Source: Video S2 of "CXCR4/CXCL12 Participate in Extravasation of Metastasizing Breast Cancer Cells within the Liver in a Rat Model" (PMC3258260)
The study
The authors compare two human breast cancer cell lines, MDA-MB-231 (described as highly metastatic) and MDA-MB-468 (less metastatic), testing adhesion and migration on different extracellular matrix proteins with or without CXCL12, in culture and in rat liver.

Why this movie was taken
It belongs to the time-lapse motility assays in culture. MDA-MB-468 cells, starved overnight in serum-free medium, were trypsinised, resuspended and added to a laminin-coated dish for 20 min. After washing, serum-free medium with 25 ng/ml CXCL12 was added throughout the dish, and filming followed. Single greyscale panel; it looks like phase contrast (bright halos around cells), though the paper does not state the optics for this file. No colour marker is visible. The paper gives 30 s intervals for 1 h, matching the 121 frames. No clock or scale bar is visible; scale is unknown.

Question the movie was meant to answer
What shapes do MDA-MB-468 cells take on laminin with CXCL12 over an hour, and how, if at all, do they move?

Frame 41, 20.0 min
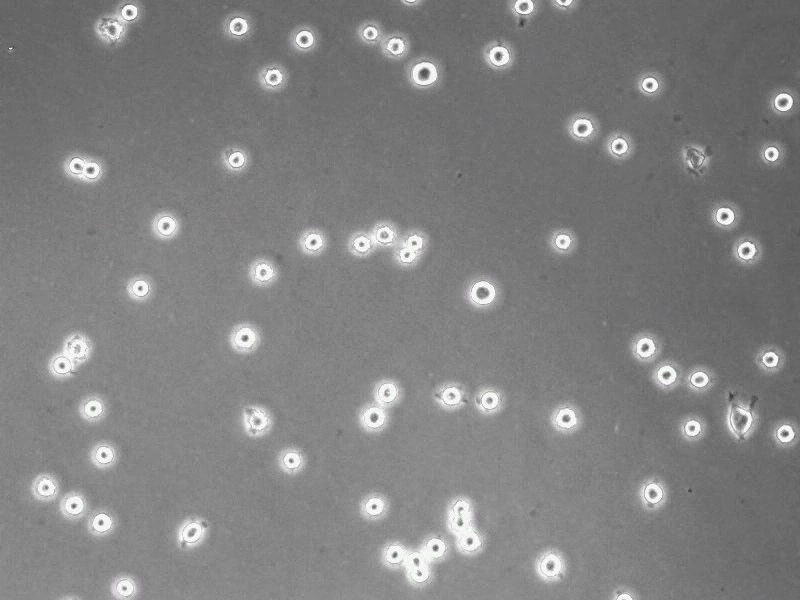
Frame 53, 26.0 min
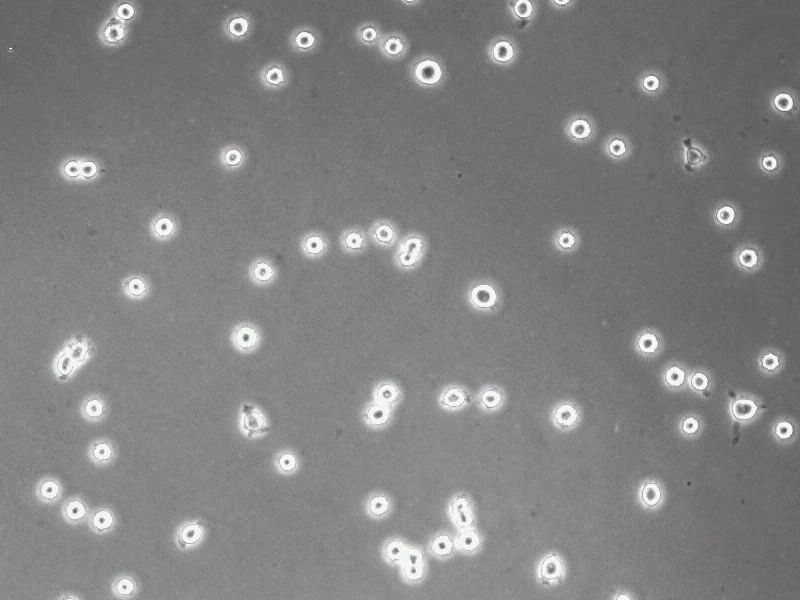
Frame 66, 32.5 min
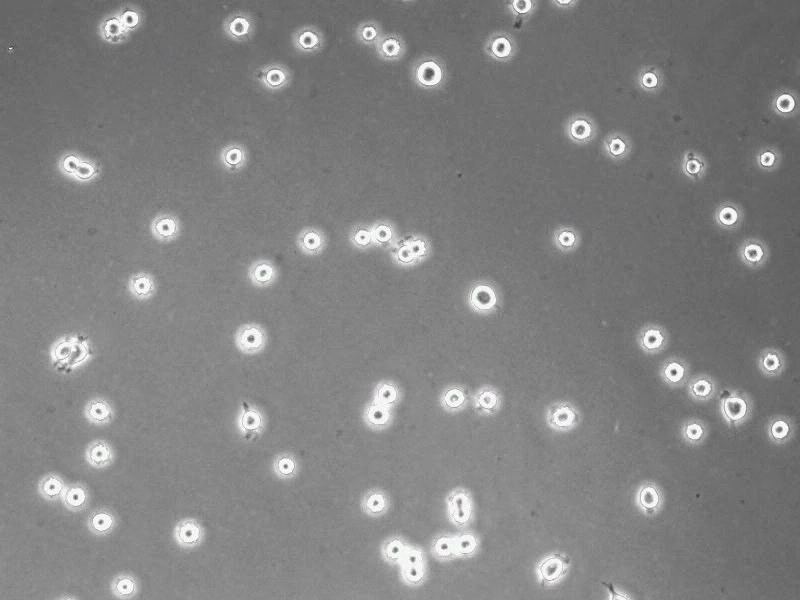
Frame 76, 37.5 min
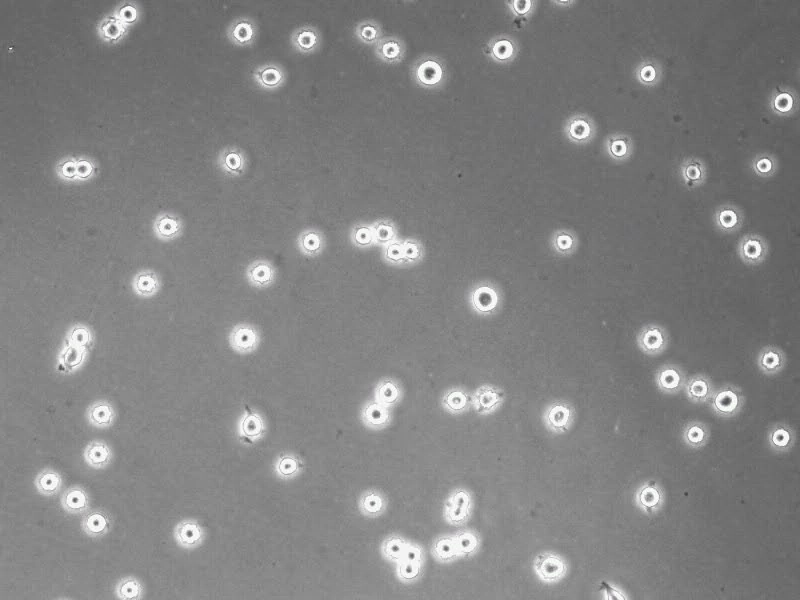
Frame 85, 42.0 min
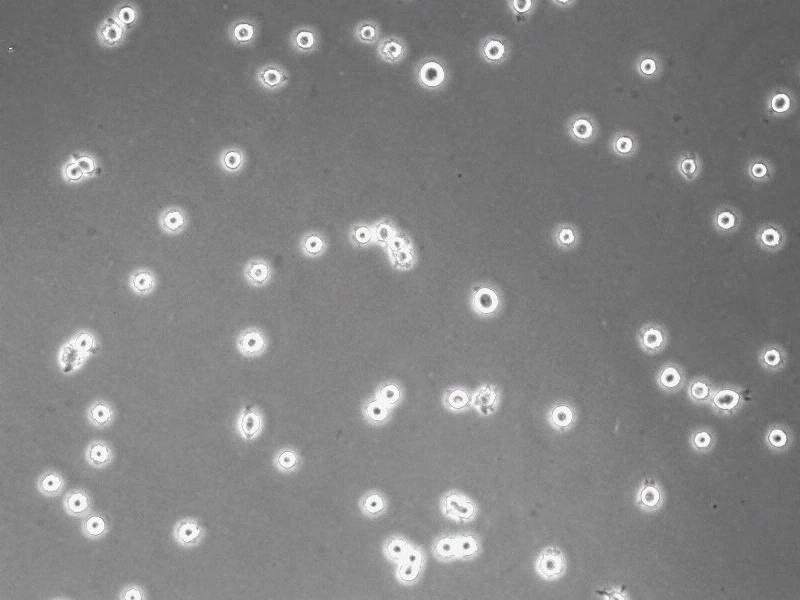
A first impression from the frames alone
Spread-and-recoil cycles may ratchet one cell forward without a lamellipodium. Frames: the cell stretches between dark feet, then rounds abruptly at 20.5-21 min and again at 31.5-32.5 min. In both collapses the body ends up nearer the side of projections that outlasted the opposite hold: first toward the two dark projections, then toward the remaining one next to the small neighbour. By eye, each collapse moves the body about half a body width, and between collapses it moves little. The notes treated these events as failed adhesion. Taken together they could be a slow stepping mode in which the weaker hold breaks and stored tension moves the body. Known from other work: rear release under myosin tension is part of normal crawling. Inference: asymmetric adhesion failure alone could produce displacement here. Two events in one cell cannot exclude coincidence.

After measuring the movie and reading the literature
One cell shifts toward feet that hold
One breast cancer cell made a sudden half-width shift as one foothold let go and later a slower slide, but most other cells that shrank did not shift, so a special stepping way of moving is not shown.

The decisive test, whether surviving feet predict direction across many cells, was not run. The claim therefore rests on two collapses in one cell, and one of the two is clean.

The cell lies at the right of a field of mostly round MDA-MB-468 cells on laminin with CXCL12. It puts out dark flat feet and stretches between them. After ten minutes with 2 px of net movement, its body jumped 12 px, half its width, within five frames, as the bottom taper let go while two upper feet remained. Field drift is far smaller. This is what one-sided release would look like; the tension is inferred.

The second event is a glide. The cell began moving up-left before rounding, moved 8 px while rounding, and slid 7.5 px more when round with few or no visible feet. The upper-left foot or the neighbour may have pulled it.

The balance is mixed. In favour, the collapses gave about 59% of the net displacement in 9 of 71 steps, and strictly between them the cell moved only about 5 px. Against, most of the path and most of the leftward shift lay outside them, and 28-38% of the first jump was undone by the next stretch.

The wider field does not support a general mode. Of 19 tracks that lost over 20% of their outline area in four frames, 17 showed no displacement beyond the control range; the exceptions were this cell and one at the image edge. Area loss is only a proxy for recoil. One round cell without visible feet moved 14.7 px in two minutes and 31 px net, so large movement does not require this cycle. Another cell shrank between two opposed feet. The focal cell also grew new feet between events, so protrusion is part of its cycle, and 'without a lamellipodium' means at most without one broad stable lamella.

In Video S1 one MDA-MB-231 cell lost two feet, rounded and shifted toward the third. This shows one similar case in the other line, not a frequency. No unstimulated movie is available.

The source paper plots path lengths and says these cells did not spread on laminin; the text read and Figure 3 do not describe recoil. Stepwise protrusion and tail retraction is known, including on laminin, and stick-slip with competing ends is reviewed. The best reading is ordinary asymmetric retraction, seen clearly once. A ratchet mode is unproved.

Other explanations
(1) Wandering of weakly attached round cells. For: 1 round cell with no visible feet, looked at closely, moved 14.7 px in frames 81-85 and 31 px net. Two of 40 other long tracks had larger net movement than the focal cell, and 3 had a larger four-frame burst, though only the first was inspected for feet. Against for event 1: a burst of this size is above the 99th percentile of windows (7.5 px), follows 20 nearly still frames and coincides with taper loss. About 15% for event 1, 30% for the slide after rounding. (2) Active pull by the upper-left foot or the neighbour. For: the glide begins before rounding and ends beside the neighbour. Against: no contact resolved before frame 70. About 40% as contribution to event 2. (3) Signal-driven contraction with feet withdrawing, not rupture. For: feet fade; one cell near (620,145) shrinks between two opposed feet. Cannot be excluded; about 30%. (4) Centroid artefact of shape change: outline and dark centre move together; under 5% for event 1. (5) Stage drift: excluded at this size.

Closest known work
Nearest, PMC4749554 (opened at passages): H1299 lung cancer cells in a 'Discontinuous' mode move stepwise by lateral protrusion, polarization and tail retraction, shown also on laminin. Same: stretch between protrusions, then retraction. Differs: clearly lamellipodial cells. What is left as new: only the setting, a barely spread MDA-MB-468 cell, n = 1. 
PMC11062138 (opened at passages): review of 1D migration with protrusions at both ends and clutch stick-slip, citing Hennig 2020, which could not be opened. Differs: 1D lines, other cells. 
PMC7407199 (opened at passages): fibroblasts lacking lamellipodia, mostly round, some moving by one thin pseudopod. Differs: knockout, pulling and not recoil. 
PMC3258260 (source, opened): not described. PMC3086868 (abstract only): round keratocytes at low adhesion with variable protrusion and retraction.

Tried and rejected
Simple threshold segmentation failed on open halos; replaced by closing with three thresholds. Watershed after frame 88 merged with the neighbour. Area loss against displacement: 50 overlapping windows, median 2.1 px, against 1.6 px in 3,010 stable windows; weak and not independent. A possible extra recoil, the cell near (690,155) moving 8.8 px at frames 55-59 with a foot below it, lies partly outside the crops seen and was not counted. Foot-by-foot tracking across cells was not run because the call budget was nearly used. Scale from the Video S1 bar was not transferred to Video S2.

